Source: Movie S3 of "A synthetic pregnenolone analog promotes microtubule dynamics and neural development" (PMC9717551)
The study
The authors synthesize analogs of the neurosteroid pregnenolone (P5) designed not to be metabolized into other steroids, screen them in a microtubule polymerization assay, and test selected ones in cultured cells, mouse cerebellar granule neurons and zebrafish embryos.

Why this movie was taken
It is the compound #43 (3-beta-pregnenolone acetate) condition of a live-cell set; companion movies show the solvent DMSO and P5. COS1 cells were electroporated with CLIP-170 fused to mOrange, shown in greyscale in a single panel. CLIP-170 binds growing microtubule plus ends, which appear as moving comets. Steroid was added after transfection at 1 µM in 0.01% DMSO and kept on throughout; cells were grown for 24 h before imaging. DeltaVision Core fluorescence microscope, 60x objective, deconvolved. The methods state one image every 2 s for 1 min, but the file has 61 frames, so the exact frame interval is uncertain; no clock is printed. Scale bar 20 µm.

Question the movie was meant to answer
How do CLIP-170 comets behave in a living cell treated with compound #43, in particular how long do they last and how far do they travel?

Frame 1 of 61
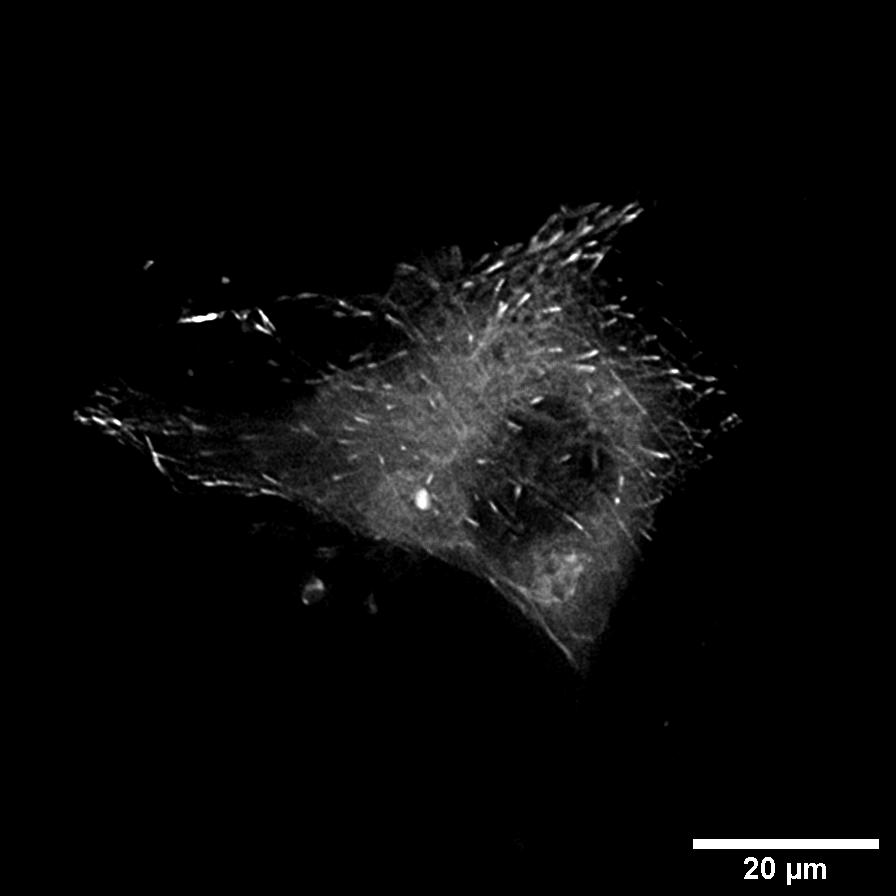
This COS1 cell carries mOrange-tagged CLIP-170, so the movie reports which microtubule ends are growing. Tubulin dimers add at the plus end, and CLIP-170 binds there through its CAP-Gly domains, helped by EB proteins, then falls off as the lattice behind matures. Each comet is therefore a turnover zone that advances with growth and vanishes when growth stops or the end leaves focus. In earlier work, pregnenolone bound CLIP-170 and favoured an open conformation that interacts more readily with microtubules [PMC9286658]. Compound #43 carries an acetate on the 3-beta position, and the test is whether comets persist and travel far in its presence. The cell has already had long exposure, so we see an adapted state, not the onset of a response.

Many microtubules appear to be growing: comets about 1–2 µm long point outward through the cytoplasm and crowd the tips of the protrusions, where many plus ends converge. Some cross the dark region, probably the nucleus, presumably above or below it. Faint lines show some CLIP-170 along the lattice, and the haze is an unbound pool; expression level could contribute to both. The large bright body is probably a CLIP-170 patch, the condensate-like body that forms in other cells when CLIP-170 is overexpressed [PMC8664194]; similar bodies sit in the DMSO companion cell, so #43 is not needed for them. Lifetime and distance cannot be read from one frame.

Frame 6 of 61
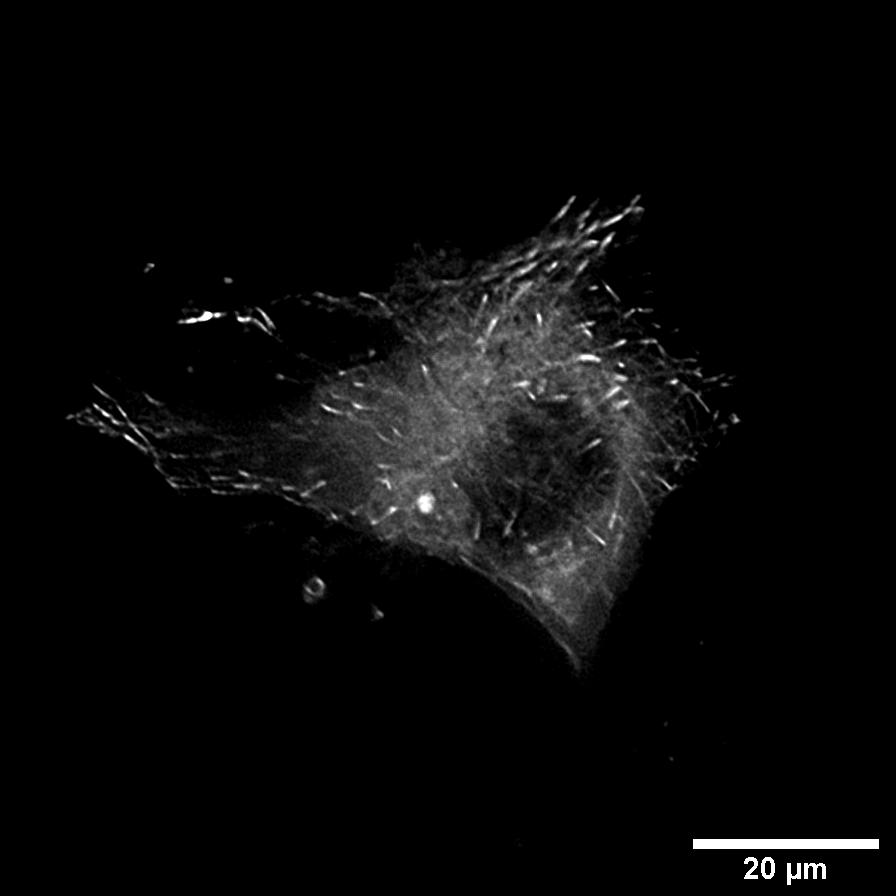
Microtubules are growing and their plus ends turning over, so the comets are real growth sites rather than fixed streaks. One end crossing the lower nuclear region keeps its CLIP-170 cap in all six frames and advances about 2.5–3 µm outward, roughly 0.5 µm per frame. That would be near 0.3 µm/s at 2 s per frame or 0.5 µm/s at 1 s, but the interval is uncertain. Its lifetime is only a minimum, since it was already present at the start and is still going. Other comets appear or vanish meanwhile, by starting, stopping or changing focus.

In the upper protrusion, comets still line up along its axis and reach the tip, probably because existing microtubule bundles guide new growth. By contrast, the brightest bars in the thin process at one side hardly move, so CLIP-170 there is probably held on stable bundles or in aggregates, and these should not be counted as long-lived comets. The large bright body shifts by only about half a micrometre and keeps its shape, as a CLIP-170 patch carried in the cytoplasm would, so it is not a comet either. Without the DMSO cell, this persistence cannot be credited to #43.

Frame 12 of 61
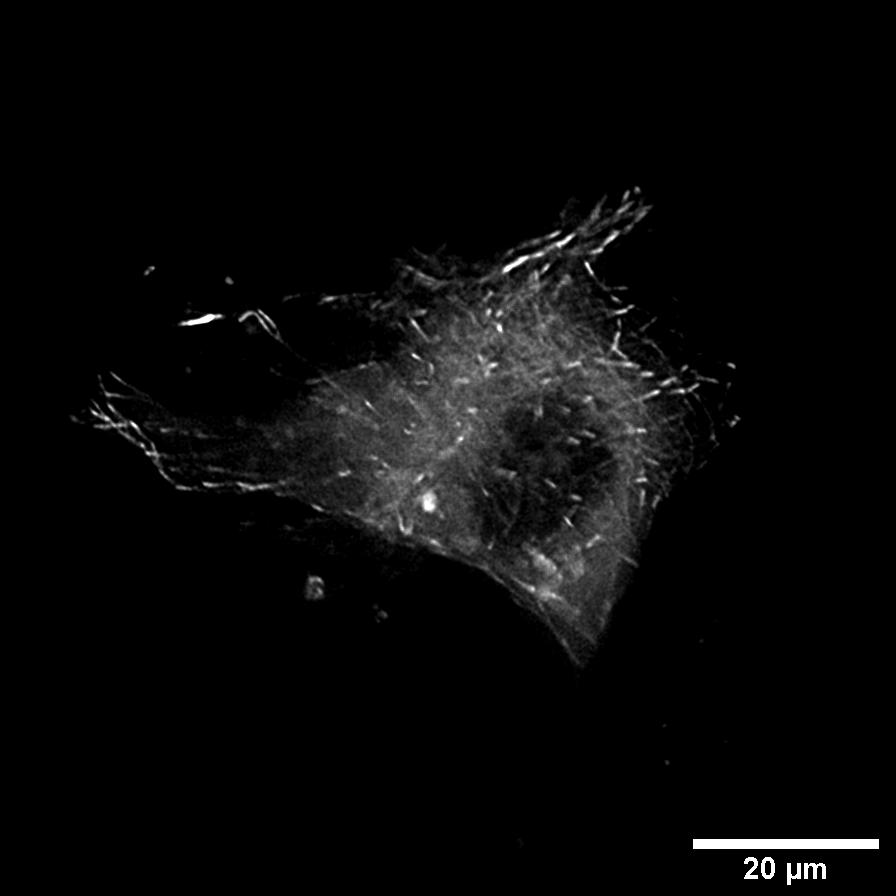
Microtubule growth continues by replacement: old plus ends lose their caps or leave focus while new ones appear, and the cell's outline barely changes. This is clearest over the nucleus, where more short comets are visible by frame 12 than at frame 6, mostly heading for the nearby cell edge. They may mark new or rescued growth, or microtubules entering the focal plane. One comet there can be followed for about five frames, moving roughly 0.5–0.7 µm per frame, in line with the earlier estimate. Shrinking microtubules carry no comet, so the balancing disassembly is not seen.

At the base of the upper protrusion, comets in adjacent tracks now form one long bright streak. It is probably several plus ends lined up on a bundle, and counting it as one would distort lifetime and distance. In the thin side process the brightest bar stays put while its neighbour has become a curved loop, which fits CLIP-170 held along bent microtubules.

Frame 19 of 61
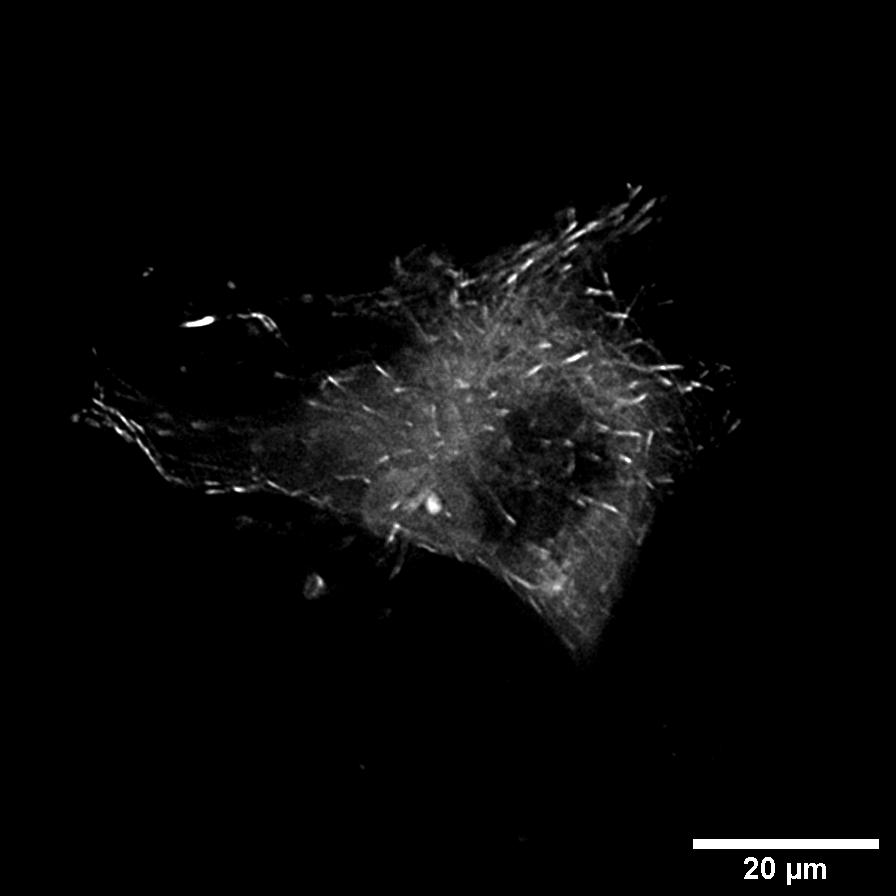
Microtubules keep growing outward from a region beside the nucleus, probably the centrosome, where short comets cluster through frames 15–18. From there, plus ends run toward the left margin, while others cross the nucleus the opposite way. By frame 19 fewer short comets lie over the lower nucleus and several bright ones sit at the nucleus's outer border, as expected if many of those ends kept growing toward the cell edge, though some may have lost their caps or left focus.

At the lower margin, CLIP-170-capped ends now extend a few micrometres past the bright cell border, probably into a thin, dim lamella.

Not all growth is radial. Near the right edge, one rod-like comet runs parallel to the margin toward the upper protrusion, covering about 6–7 µm between frames 12 and 19, or 0.9 µm per frame, faster than the ends followed so far. The edge or existing microtubules probably guide it. At frame 19 it meets an outward-growing end, so the sharp angle there is two crossing plus ends rather than one bent microtubule.

The long streak in the upper protrusion has split into separate comets, supporting the view that it was several plus ends on a bundle. The stationary bar in the side process persists, so its signal is not tip growth.

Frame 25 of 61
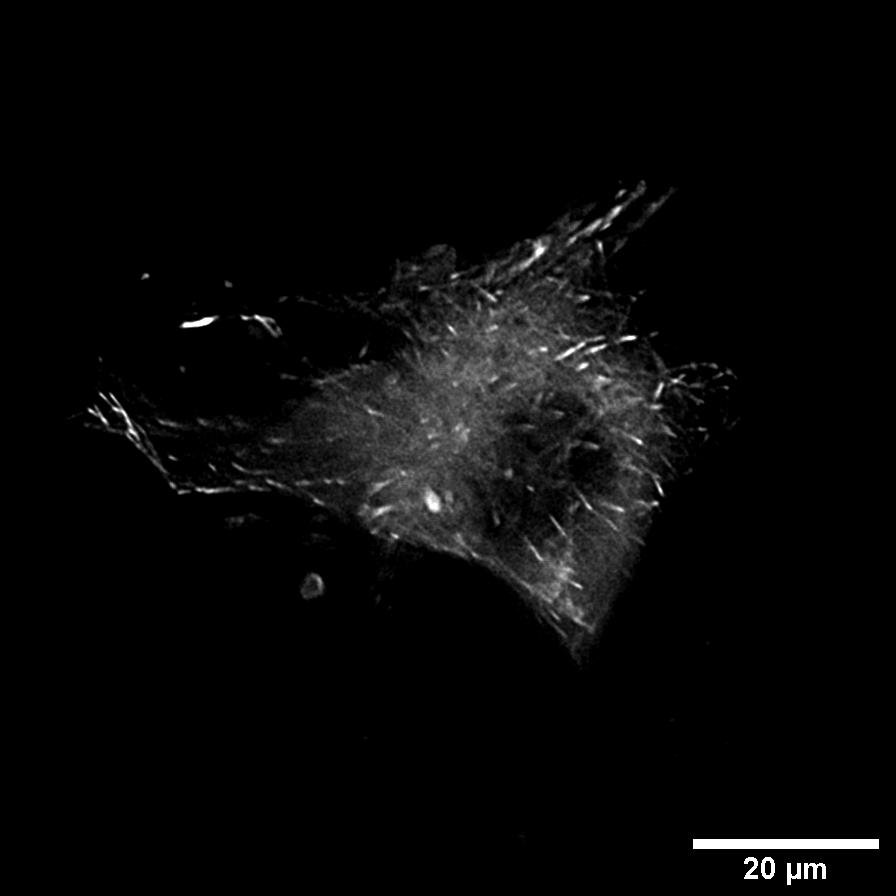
Many plus ends that crossed the nucleus keep their CLIP-170 caps toward the cell's right-hand margin and lower corner. By frame 25, short comets fan out at the nuclear border and along that margin. One end over the lower nucleus advances roughly 0.7 µm per frame during frames 19–21; later, another comet lies ahead on nearly the same line, possibly the same end. Above the nucleus, parallel comets follow one another on neighbouring tracks, so track length cannot be equated with one comet's run.

The plus end running along the right-hand margin keeps going. It passes the outward-growing end it met at frame 19, leaves a line of label along its own path in frames 22–23, and by frame 25 has advanced about 5–6 µm more, again near 0.9 µm per frame. It brushes another end around frames 23–24, the only place where its identity is in doubt. So meeting the cell edge need not end growth: a microtubule can turn along it. Beyond it, curved and crossing filaments in the thin lamella suggest that other growing microtubules buckle there.

Fresh puncta beside the nucleus fit continuing nucleation at the centrosome, though ends seen end-on are possible. Comets below the lower margin have mostly faded, through cap loss or defocus.

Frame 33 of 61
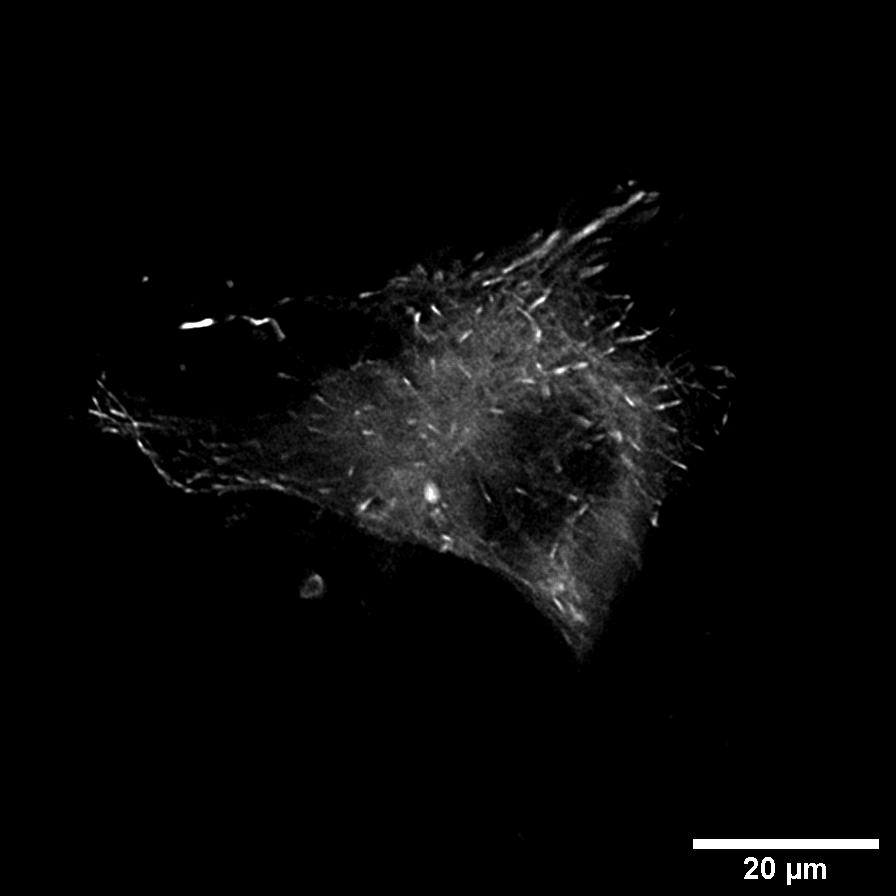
Two stages of microtubule growth overlap: plus ends that crossed the nucleus are finishing at the right-hand margin, while a newer set spreads from beside the nucleus. Comets crowd that margin through frames 28–29, then thin out along its lower part by frame 33, leaving a hooked one at the edge. The cortex probably makes many ends pause or switch to shrinkage, losing CLIP-170, although defocus could remove some. A comet that ends there may therefore reflect cell geometry as much as #43.

The end that ran along this margin now turns outward into the thin lamella. It advances about 4 µm between frames 25 and 30, slows, fades to a line by frame 32 and has lost its cap by frame 33. That closes a run of about 20 frames and 16 µm, assuming it kept its identity through the crossing: growth can last much longer than the short runs followed elsewhere.

The puncta beside the nucleus give way to short comets scattered through the left and upper cell body, which strengthens the case for outward growth from the centrosome, although individual ends cannot all be linked. Toward the upper edge, some comets are strongly curved by frame 33, probably microtubules bending against the cortex or other filaments. For these, straight-line displacement would underestimate distance grown. The stationary bar in the side process still persists.

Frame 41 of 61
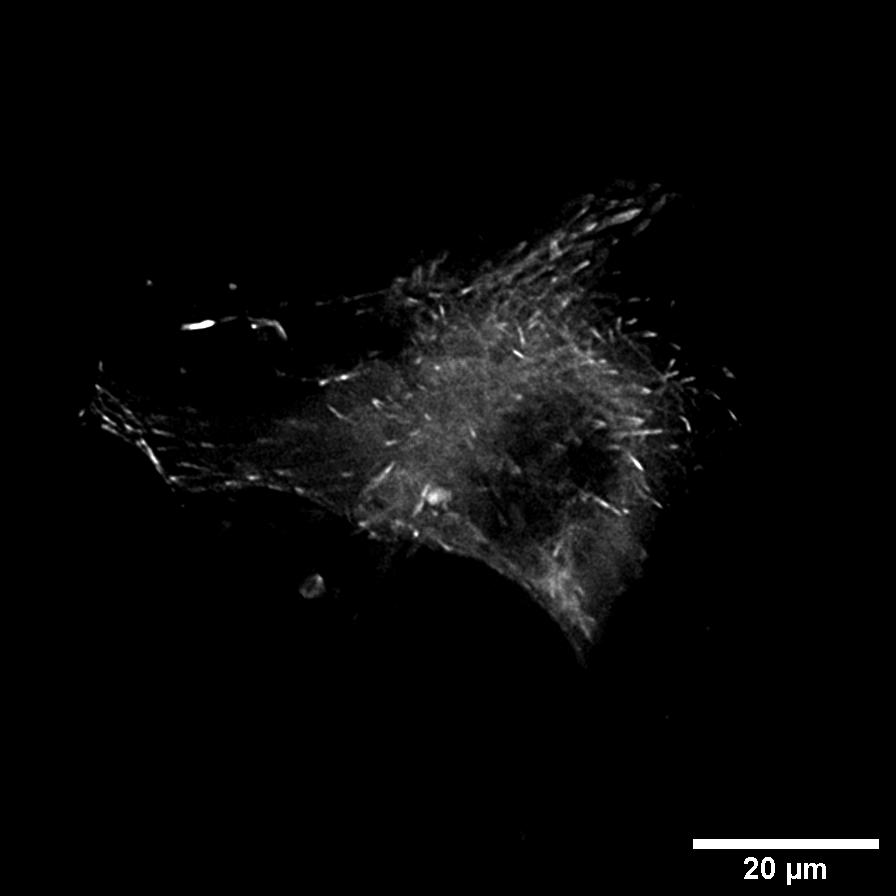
Microtubule growth outcomes now diverge within the same cell. At the nucleus's outer border, one plus end appears to keep its CLIP-170 cap from frame 34 to 41, advancing about 2.5–3 µm toward the right-hand margin. That is roughly 0.4 µm per frame, at the slow end of earlier estimates, and its lifetime remains a minimum. Above the nucleus, a bright comet pair advances at a similar or faster pace through frame 37, then fades by frame 40 well short of the margin. Those ends probably paused, underwent catastrophe or left focus, so meeting the cortex is not the only way a run ends.

Near that outer border, some comets stretch to about 4 µm by frame 41. Slower CLIP-170 release could lengthen them, but so could closely aligned ends.

The large bright body changes as growing ends reach it: from frame 38 short comets meet its flank, and by frame 41 its outline is broader and less regular, with a straight labelled streak leaving it toward the lower margin. In other cells, comets pass through and deform CLIP-170 patches [PMC8664194], which fits a soft condensate better than a rigid aggregate. Microtubules passing just above or below it remain possible.

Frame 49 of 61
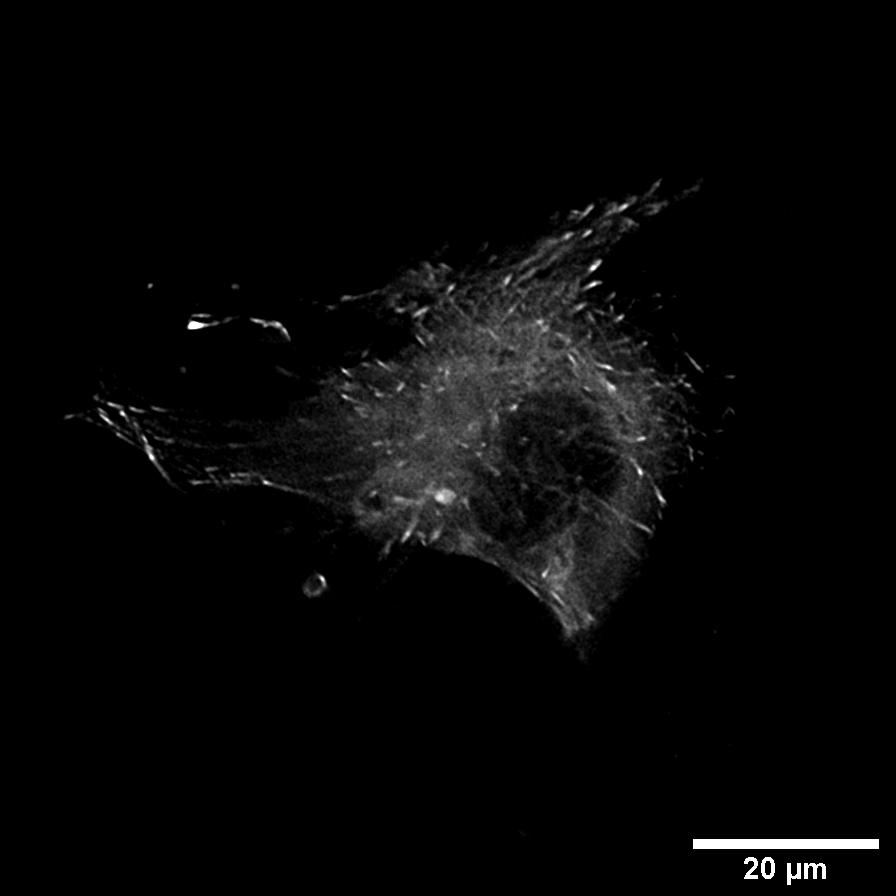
Microtubules keep extending outward, and the label they leave helps explain the elongated comets. At the nucleus's lower outer border, one plus end advances about 3.5 µm by frame 49, near 0.45 µm per frame. Its bright signal shrinks to a short cap ahead of a faint line, so some CLIP-170 probably remains on the lattice or a neighbouring microtubule. Comet length here is therefore not a clean measure of release rate. Just above, the end followed since frame 34 advances about 5 µm more and nears the margin beside a second end: a run of at least 15 frames and about 7–8 µm, if the pair has not swapped. By frame 49 another bright end is already following on its track.

The plus ends scattered through the left cell body now gather at its upper edge, and parallel comets run along the base of the upper protrusion, whose labelled tip reaches about 2.5 µm farther, supporting continued outward growth along shared tracks.

Comets and streaks radiate from the bright body to the lower margin and beyond in frames 42–47, stretching its outline, and it is compact again by frame 49. That reversible deformation supports a soft CLIP-170 patch crossed or pushed by microtubules. The stationary bar has shortened to a bright end with a thin tail, through label redistribution, bending or defocus.

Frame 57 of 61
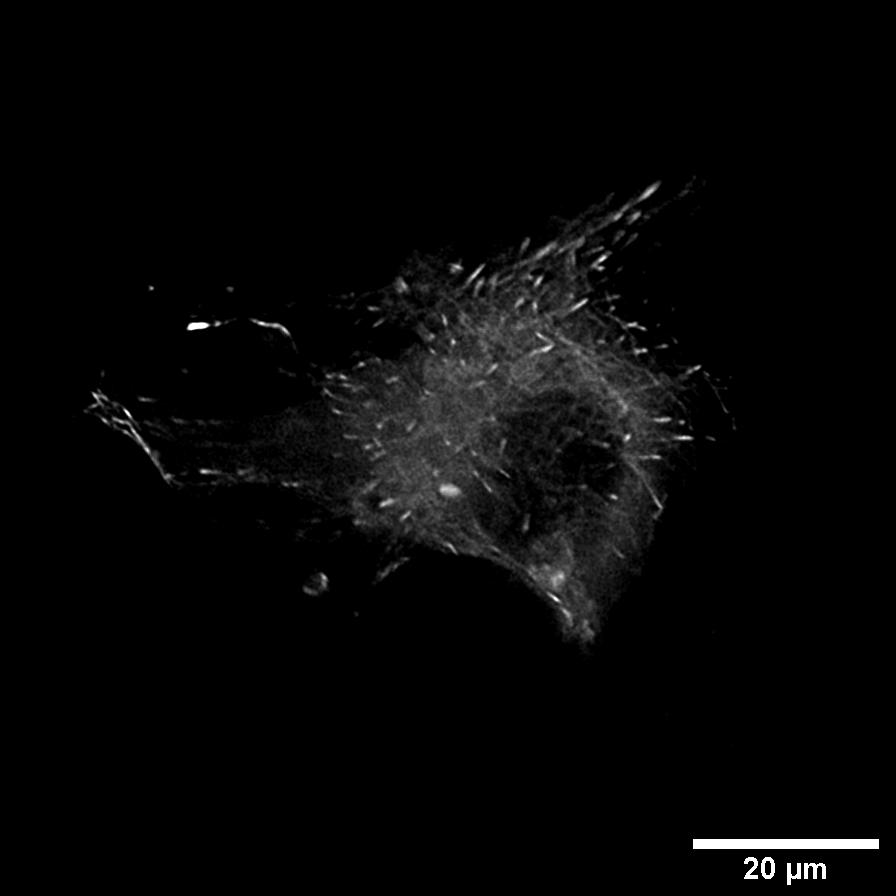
Microtubules are now growing in successive runs along shared tracks. Beside the nucleus's outer border, the two plus ends nearing the right-hand margin at frame 49 lose their distinct caps around frames 52–53. The bright end behind them, present while they were still capped, keeps advancing and by frames 54–57 reaches almost the same place, trailed by a faint line. Because it coexisted with them, it is a separate microtubule, probably guided by an existing one, rather than rescue of the first. A persistent track therefore must not be scored as one long-lived comet.

Farther out, a single end keeps its CLIP-170 cap through frames 52–57 and advances about 3 µm, near 0.6 µm per frame, within the earlier range. Short comets dot the nucleus from frames 53–54 and are still there at frame 57, so plus ends keep passing above or below it.

Comets crowd the base of the upper protrusion, and others again extend beyond the lower border, supporting a thin lamella there. The stationary bar persists. Growth remains vigorous, but this cell alone cannot show that #43 prolongs it.

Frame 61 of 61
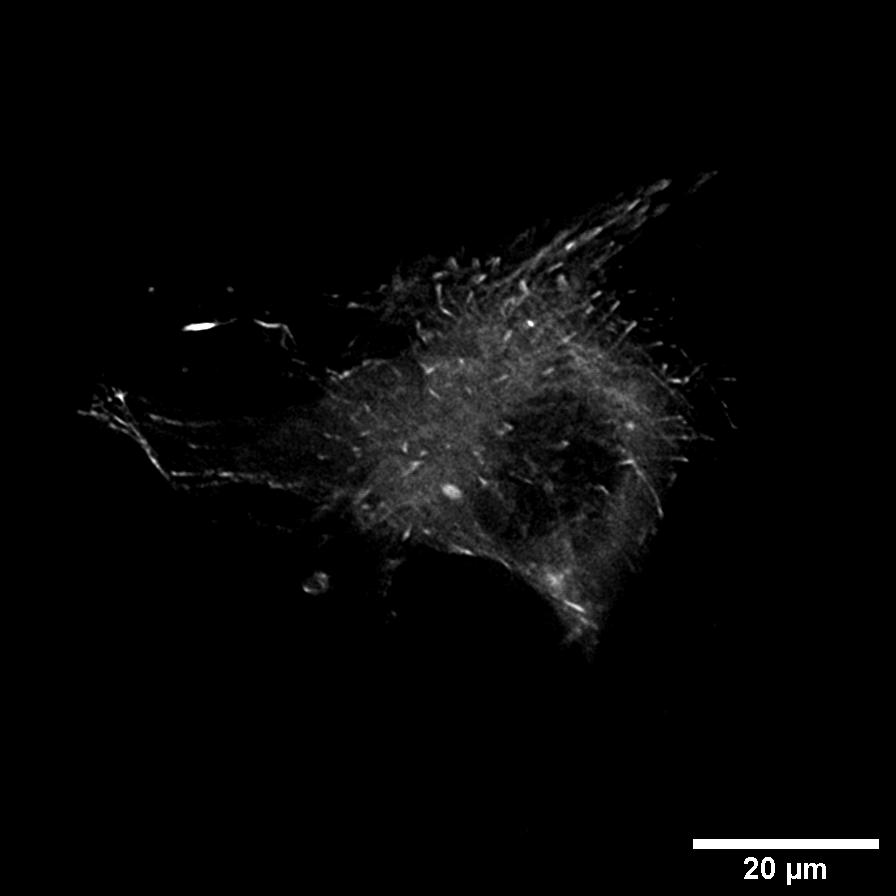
Microtubule growth runs to the end of the recording without slowing visibly. Above the nucleus, one plus end keeps its CLIP-170 cap through frames 57–60, advances about 2 µm, or 0.7 µm per frame, and dims sharply by frame 61, through pausing, catastrophe or defocus. It dims in the cell interior, so a run can probably end without reaching the cortex.

At the right-hand margin, the following end noted at frame 57 barely advances, while its curved track stays labelled. That microtubule is probably stalled against the cortex, with CLIP-170 kept along its lattice or a neighbour's, so persistent label there does not mean continued growth.

Along the upper edge short comets stand in a row by frames 60–61, some hooked, as if growing ends bend near the cortex. The upper protrusion's labelled tip reaches farther again, by about 2.5 µm.

The ends followed in this cell advanced roughly 0.4–0.9 µm per frame, and the longest kept a cap for about 20 frames. Several lifetimes are only minimums. Whether #43 lengthens them requires comparison with the DMSO and P5 cells, ideally many of each, and a confirmed frame interval.

